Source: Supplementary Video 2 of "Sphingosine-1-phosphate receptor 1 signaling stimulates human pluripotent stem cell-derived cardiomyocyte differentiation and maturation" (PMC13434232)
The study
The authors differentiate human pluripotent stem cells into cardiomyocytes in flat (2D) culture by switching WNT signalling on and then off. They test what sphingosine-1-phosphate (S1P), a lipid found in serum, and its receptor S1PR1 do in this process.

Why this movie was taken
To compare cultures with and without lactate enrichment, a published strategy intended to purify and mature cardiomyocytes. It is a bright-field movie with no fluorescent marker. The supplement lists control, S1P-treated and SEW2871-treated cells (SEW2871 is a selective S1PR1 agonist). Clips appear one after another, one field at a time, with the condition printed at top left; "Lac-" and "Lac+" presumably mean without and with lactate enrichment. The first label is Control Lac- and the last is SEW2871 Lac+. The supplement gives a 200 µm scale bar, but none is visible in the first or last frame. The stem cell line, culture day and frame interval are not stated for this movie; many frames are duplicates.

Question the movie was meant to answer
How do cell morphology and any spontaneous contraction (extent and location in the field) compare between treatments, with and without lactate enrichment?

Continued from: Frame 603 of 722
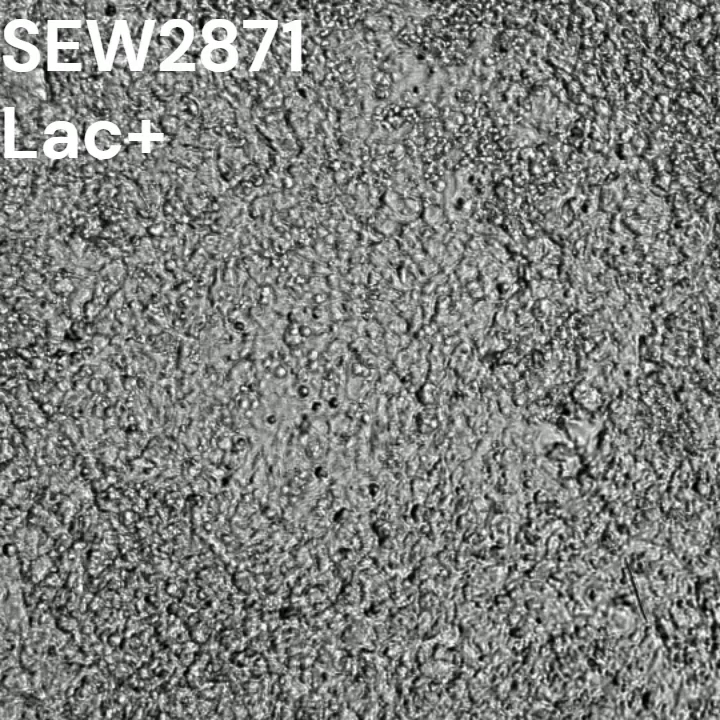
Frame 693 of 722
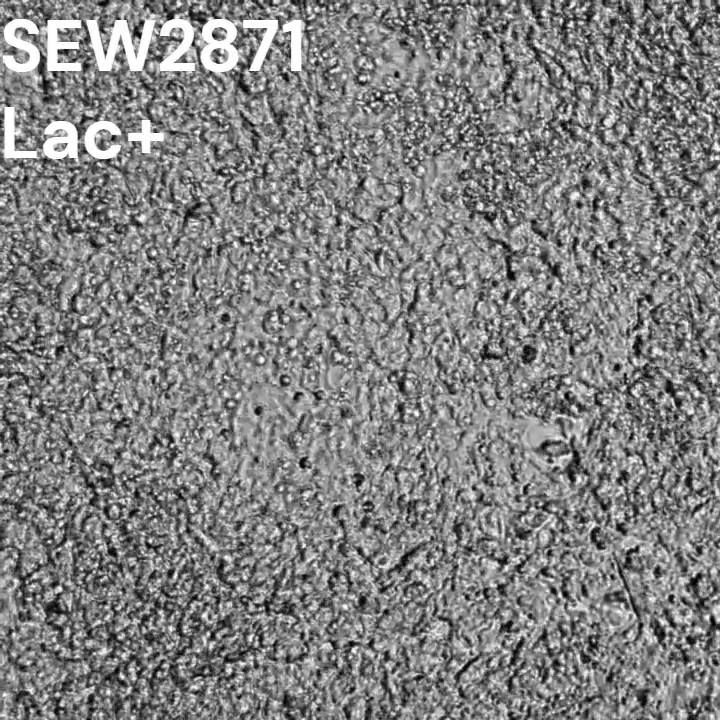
The SEW2871-treated, lactate-enriched layer is beating, so functional cardiomyocytes are present in this culture after the enrichment step. The tissue sweeps toward the upper left four times, springing back close to its start after each of the first three and just turning back from the fourth at the end. The sweeps are evenly spaced, about 25 movie frames apart, as expected from repeated sarcomere shortening and relaxation under a regular pacemaker.

The layer also strains: round bodies in the thin central patch and tissue toward the upper right travel roughly twice as far as the straight strand near the lower right, which also turns slightly earlier, while the lower-left tissue turns later. The small cleft near that strand changes from splayed to more rounded during sweeps, and creases appear elsewhere. Stage movement would not do this. The smaller displacement at the lower right probably reflects firmer anchorage or distance from the strongest pull, which may lie outside the field.

Shared motion fits electrically coupled cells, but non-muscle passengers would move too. Both receptor-agonist fields beat repeatedly and widely after lactate, while the control field gave one weak, patchy contraction. This is compatible with S1PR1 signalling favouring contractile tissue, but single fields cannot establish effect size or purity.

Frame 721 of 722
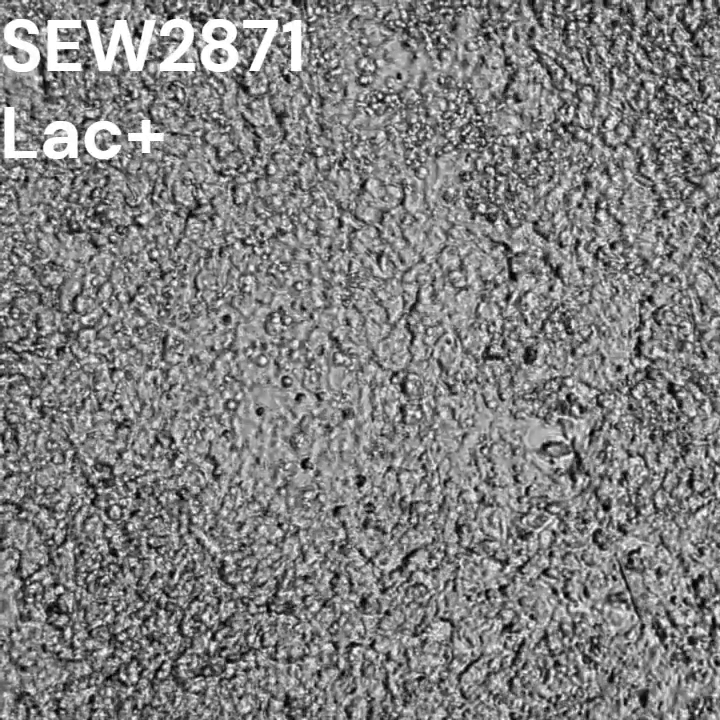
The SEW2871-treated, lactate-enriched layer completes one more beat cycle before the movie ends, so the contraction seen earlier is sustained at the same spacing. From its upper-left position it moves back toward the lower right, turns, sweeps to the upper left again and has begun the next return. It ends close to where this interval began.

The branching crease in the upper-right tissue becomes indistinct during the excursion and reappears on return, suggesting local strain, though a focus change could contribute. Outward and return strokes take about the same number of frames, and the layer does not linger clearly at either extreme, so neither position can be named as rest: bright-field displacement does not show when calcium rises or myosin pulls.

Across the movie, the S1P and SEW2871 fields beat repeatedly across most of the view, with and without lactate enrichment. The unselected control showed no clear beat, and the lactate-enriched control showed one weak, patchy contraction. That is compatible with S1PR1 promoting contractile tissue or its pacing, but replicate fields, calcium imaging and troponin staining would be needed to separate this from field choice, cell density or a change in beating alone.

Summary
Cardiomyocytes couple electrical excitation to calcium release and sarcomere shortening, while gap junctions and adhesions can spread beating through a sheet. The movie samples six separate fields, so frame numbers mark conditions, not one culture's development. The unselected control (from frame 1) formed mounds and uneven layers without a clear beat. The lactate-enriched control (from about frame 123) kept a tensed sheet beside cleared ground and contracted once, weakly and in patches (frames 173–183, with a slow tail to about 200). S1P-treated cells beat repeatedly without lactate enrichment (frames 243–361), swinging the tissue between large openings, and with it (363–481), where regions moved out of step. SEW2871-treated cells beat repeatedly without enrichment (483–601), narrowing and folding their openings, and with it (603–721), in a nearly continuous layer. Local strain and repeated return distinguish contraction from stage motion. S1PR1 activation may favour contractile tissue, but absolute times and rates are unknown.

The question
The movie answers partly. The control showed no clear beat without lactate and a single contraction with it, reaching about 0.3% of the field width. All four S1P or SEW2871 fields moved cyclically across much of the view, typically by about 10% of the field width with S1P, 3–4% with S1P plus lactate, 6–7% with SEW2871 and 3–4% with SEW2871 plus lactate. Cycles repeated about every 42, 31, 36 and 25 movie frames respectively, so the two lactate-enriched treated fields moved less and more often than their unselected counterparts, if clips play at recorded speed and share a magnification. Motion was strongest between the large openings with S1P alone, around the upper openings with S1P plus lactate, across the upper and left tissue with SEW2871 alone, and in the central and upper-right tissue with SEW2871 plus lactate. The treated sheets were more continuous than the controls. In the paper's companion movies, an untreated control field showed at most faint motion at one mound whereas serum, S1P and SEW2871 fields beat, and an S1PR1-knockout field given S1P was still. Single fields and no cardiac marker leave purity, maturation and causation unresolved.

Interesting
First, neighbouring regions moved out of step, in the same order on every beat (frames 363–481 and 483–601). This could reflect conduction delay or mechanical lag. I am confident in the asynchrony, not its cause. Calcium or voltage imaging, repeated with a myosin inhibitor such as blebbistatin, would separate them.

Second, the S1P-treated sheet slid over stationary cells (frames 333–361), and specks in an opening moved with the lactate-enriched sheet (frame 455). Loose attachment and a spanning film are likely; whether S1P alters adhesion is a guess. Loose attachment would also enlarge the visible swing without any extra force. Traction-force microscopy and staining for paxillin, fibronectin and actin would test this.

Third, the lactate-enriched control had broad cleared ground and only one weak contraction, but the agonist-treated fields kept nearly continuous, regularly beating layers (frames 123–243, 363 and 603). S1PR1 might protect cells, or more cells might already be cardiomyocytes; seeding could also explain it, so confidence is low. Matched seeding, troponin and cleaved caspase-3 staining, and adding an S1PR1 antagonist only during lactate exposure would distinguish these.

